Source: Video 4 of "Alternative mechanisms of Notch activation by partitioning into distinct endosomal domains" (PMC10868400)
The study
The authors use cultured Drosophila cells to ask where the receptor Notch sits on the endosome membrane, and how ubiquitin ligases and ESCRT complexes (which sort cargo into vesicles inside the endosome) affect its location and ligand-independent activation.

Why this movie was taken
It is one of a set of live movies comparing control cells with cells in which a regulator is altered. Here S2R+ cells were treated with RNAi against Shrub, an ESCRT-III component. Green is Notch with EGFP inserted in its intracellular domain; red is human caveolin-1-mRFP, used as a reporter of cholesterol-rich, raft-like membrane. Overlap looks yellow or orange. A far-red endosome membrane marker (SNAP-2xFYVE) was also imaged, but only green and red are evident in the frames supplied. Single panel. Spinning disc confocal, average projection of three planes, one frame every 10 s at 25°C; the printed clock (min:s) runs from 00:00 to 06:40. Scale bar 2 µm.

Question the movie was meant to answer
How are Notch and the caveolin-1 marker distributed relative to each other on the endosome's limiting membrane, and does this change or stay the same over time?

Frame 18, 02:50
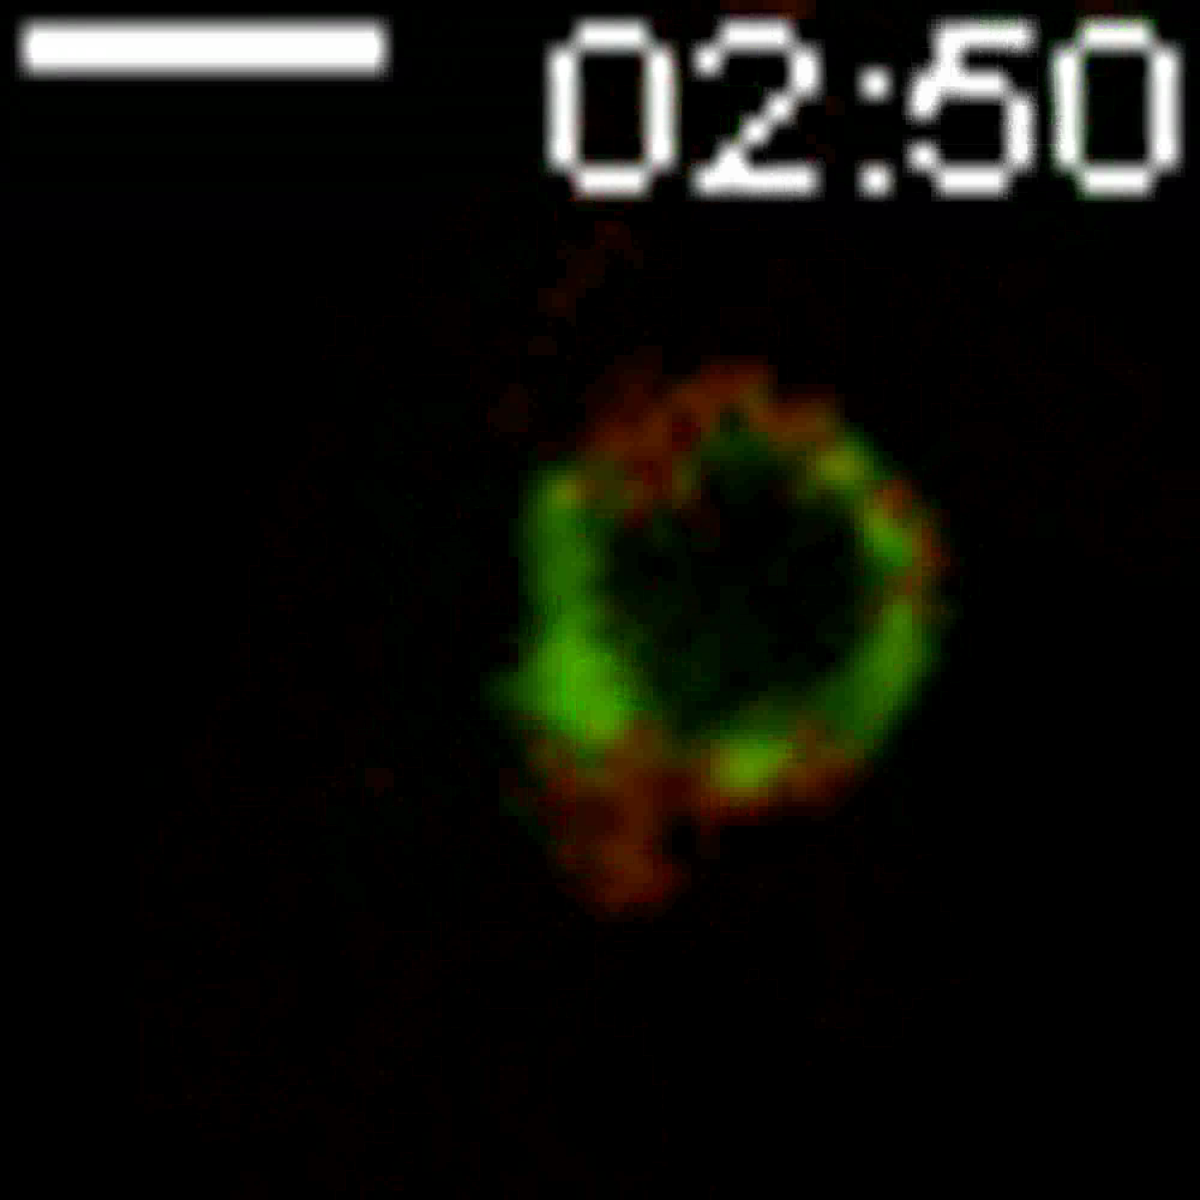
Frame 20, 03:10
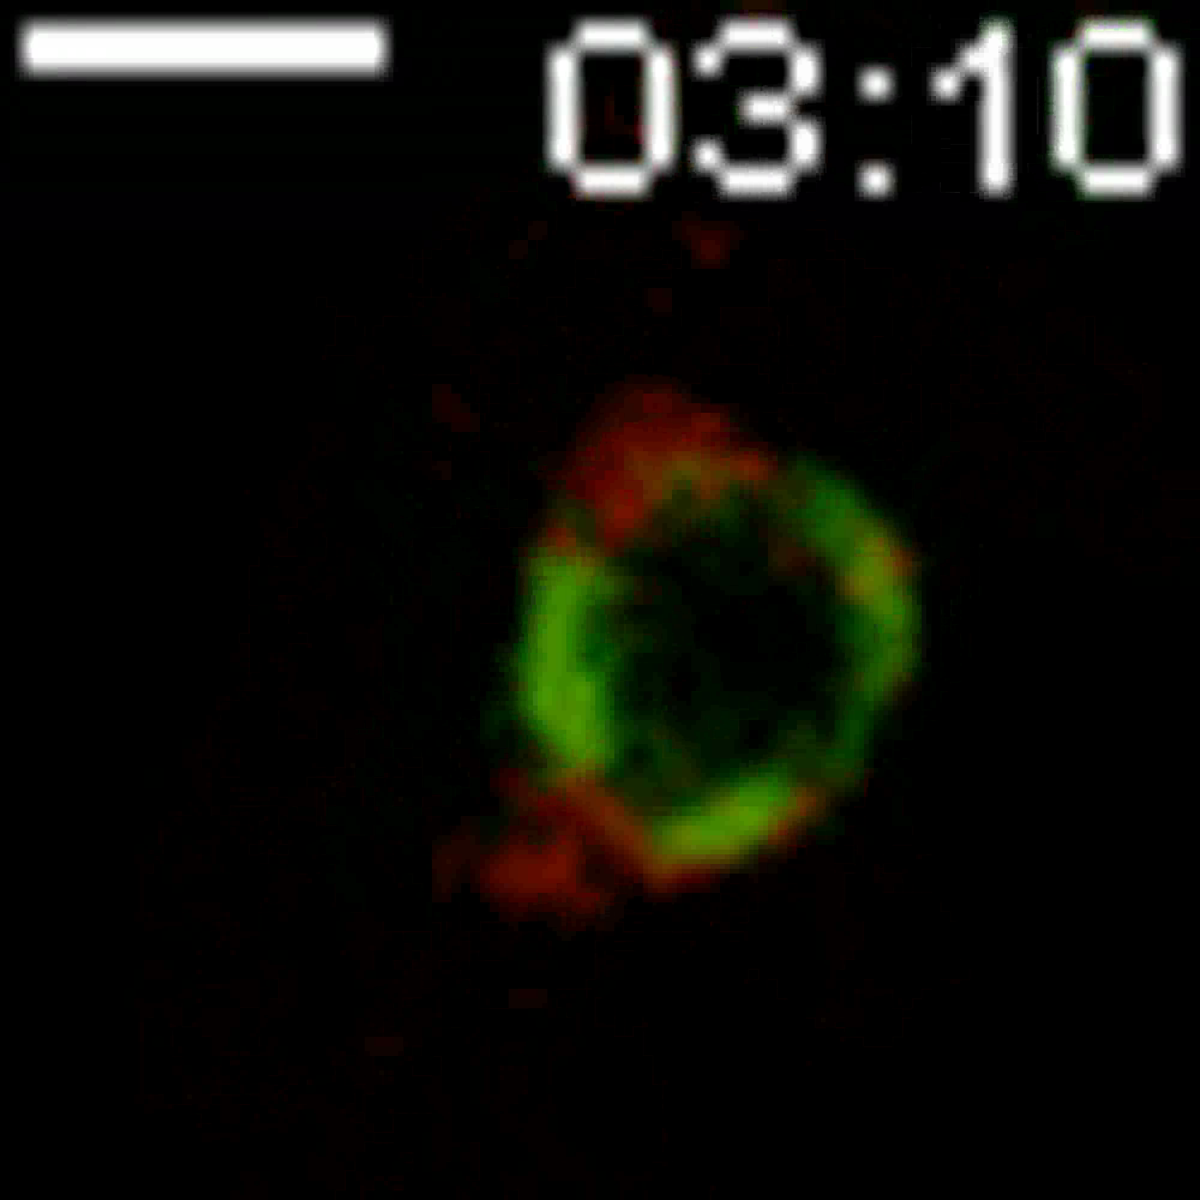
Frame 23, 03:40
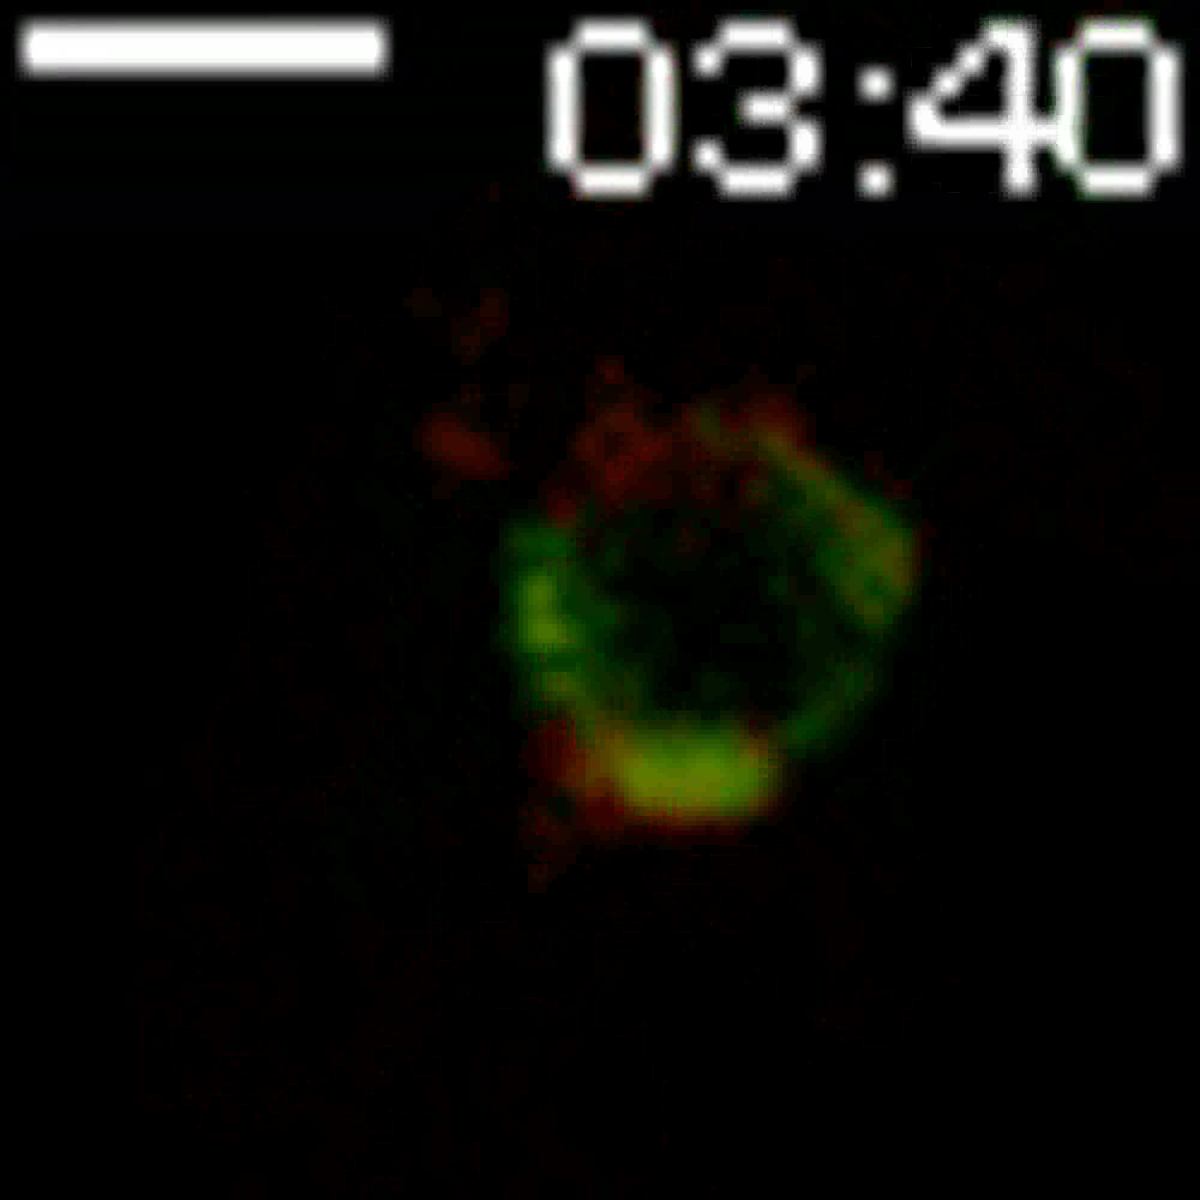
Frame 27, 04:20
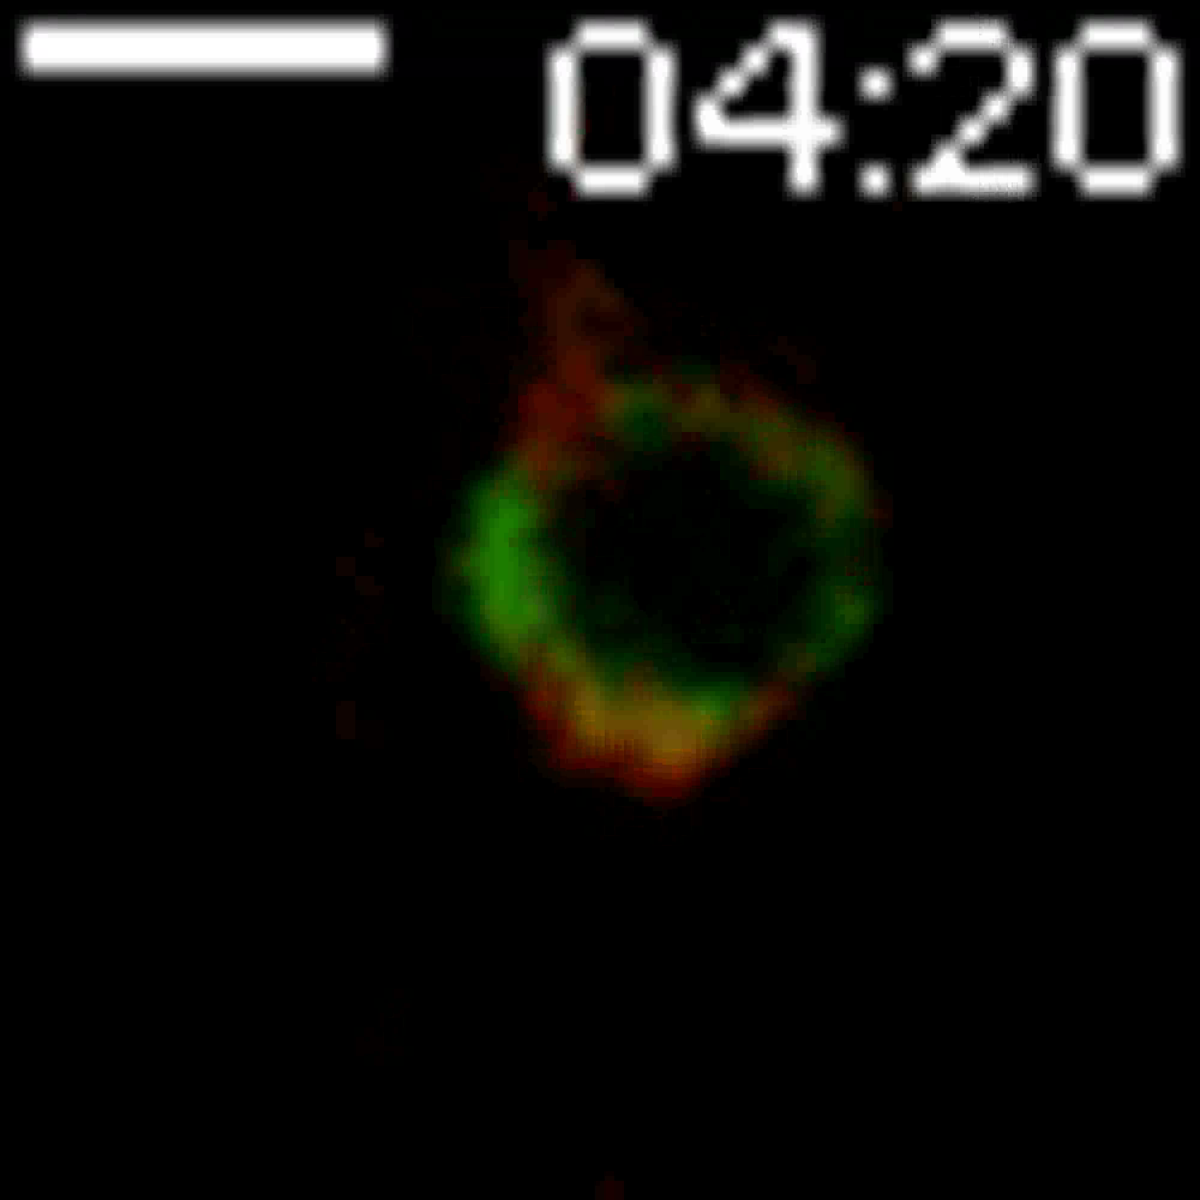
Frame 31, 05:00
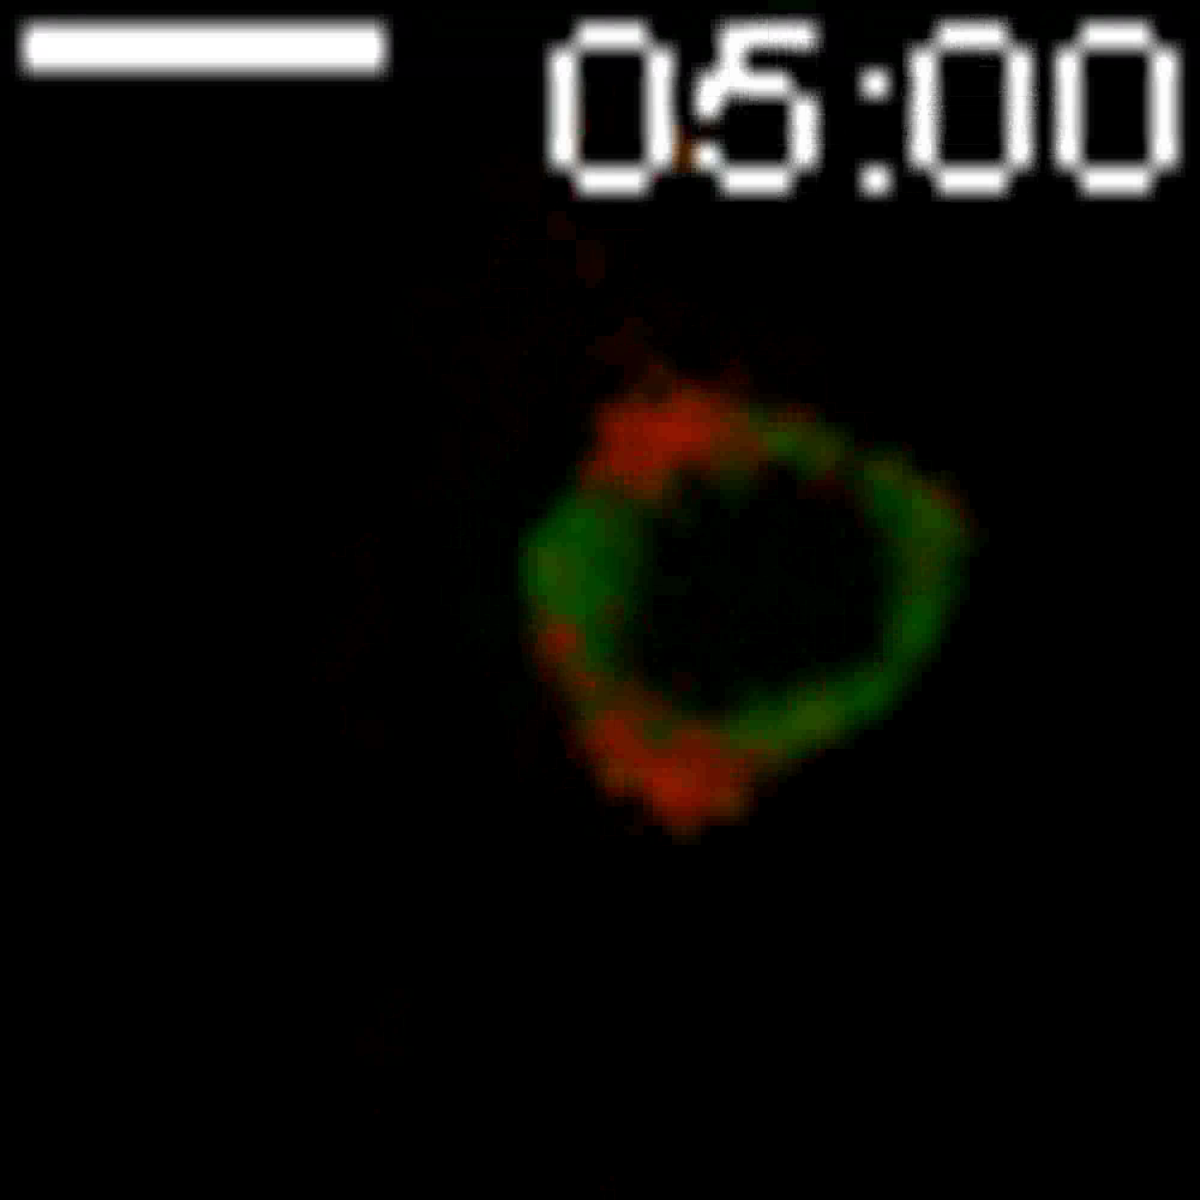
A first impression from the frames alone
A new Notch domain appears first, gains caveolin-1, then ends as a caveolin-1-dominated outer domain with Notch on the inner edge. Seen: a short Notch patch at 02:50-03:00 lengthens into a Notch band at 03:10, gains caveolin-1 from its outer edge at 03:20, is fully mixed at 03:40, is caveolin-1-rich at 04:00-04:10, and by 04:30 shows caveolin-1 outside with Notch thin along the inside. The order is Notch, mixed, caveolin-1, over about 100 s. Caveolin-1 fades faster than Notch over the movie, so differential bleaching would push the ratio the other way. Inference: this may be domain maturation, in which Notch clustering nucleates or captures raft-like membrane and is then displaced; or lipid or caveolin-1 may arrive from the adjoining neighbour, which fades there at 03:30-03:40. Neither the notes nor the background describes such an ordered sequence.

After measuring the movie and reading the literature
Notch patch briefly brightens in caveolin-rich endosome membrane
In one event on one endosome, a Notch patch grew for about a minute on membrane that already carried caveolin-1 and then faded while neighbouring caveolin-1 overlapped it, which does not show that Notch builds a new caveolin-1 domain.

Limits first: this is one event on one endosome in one Shrub-knockdown movie. The membrane marker that could tell sliding from real gain is not in the movie, and no second Shrub movie exists. The order test that could be run, on other Notch rises of the same ring, came out against a fixed order: caveolin-1 lagged in 7 of 17, was simultaneous in 4 and led in 6.

Seen: a Notch patch grows at the lower rim from 02:50 to 03:40, is mixed with caveolin-1 at 03:40-04:10, and loses most of its Notch by 04:30-04:40. As a share of the rim, Notch goes from 0.08 to 0.25 and back to 0.09; caveolin-1 from 0.12-0.15 to 0.30 and back to 0.17. Caveolin-1 trails Notch at half-rise by 10-24 s.

The claim of a new domain that matures does not hold. The sector favoured caveolin-1 before the patch (relative share 1.51), less during it (0.99), and again afterwards (1.54-1.56). Caveolin-1 lay outside Notch at the bottom rim from the first frames. The jump in red at 03:50 is mostly a brightening of the whole endosome. Notch, not caveolin-1, fades faster in this window.

The best reading is that a neighbouring caveolin-1 mass comes to overlap the patch. Red outside the rim moves from about 121 to 101 degrees, toward the band, then back; band red rises from 122 to 171 as the neighbour falls from 251 to 185. Against this, combined red is not strictly conserved: its share jumps between frames 20 and 21, and the sum dips at frame 23. Focus or rotation therefore remains a serious rival. Sliding, exchange, and the fate of Notch are untested.

None of 4 other movies shows the sequence by eye. Videos 1 and 3 peak at zero lag and Video 5 shows no correlation; Video 2 was not measured.

The source paper, PMC10868400, already reports overlap followed by separation in this movie (Fig. 7B), and Fig. S5B shows caveolin-1 falling on most Notch spots and rising on a few. It gives no order of arrival, and searches found none elsewhere. What remains new is a one-to-two-frame offset in one event, so I score it low.

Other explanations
1. Focus change or rotation of an uneven endosome in a three-plane average, about 25%. For: movement of tens of pixels per frame, brightness jump at frame 24, red not strictly conserved. Against: both channels' angular patterns stay coherent for many frames. Untested without the z-stack.
2. Maturation, Notch first then caveolin-1 then Notch displaced, about 7%. For: 10-24 s lag in this one event. Against: caveolin-1 present beforehand; other rises 7 positive, 4 zero, 6 negative; ring-wide correlation peaks at zero lag, 0.39.
3. Transfer of caveolin-1 from the neighbour by fusion or lipid exchange, about 8%. For: neighbour falls as the band rises. Against: apposition would look the same here; no photoactivation test.
4. Differential bleaching alone: rejected, because shares of the ring cancel uniform bleaching.

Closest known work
Nearest, opened: PMC10868400 (the source). Same: this movie, Notch-Cav1 overlap then separation, and caveolin-1 traces on Notch spots going both ways. Left as new: only a 10-24 s Notch-first offset in one event, too little to count.
PMC1851096 (passages opened): raft-type domains on late-endosome limiting membrane and internal vesicles by fractionation; no live order.
PMC9642905 (abstract opening only): separation of endosomal degradative and recycling microdomains, different markers.
PMC7563750 (abstract opening only): raft clusters recruit signalling proteins at the plasma membrane, dwell times under 0.1 s.
Six searches found no report of Notch clusters capturing caveolin-1 on endosomes.

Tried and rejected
Peak-following window: unstable when the Notch band fades, replaced by fixed sectors with centre jitter. Ring-wide lag: no displaced peak. Band-only lag is skewed positive (0.43 at 0, 0.29 at +1, 0.26 at +2; 0.20 at -1), which includes this event. Rest of ring 0.37 at 0, 0.15 at +1, 0.04 at -1, a weak skew the same way. Strict conservation of red in band plus neighbour: fails between frames 20-21 and at frame 23. Layering as an end state: rejected. Video 3 served as positive control for zero-lag co-movement (r 0.85).

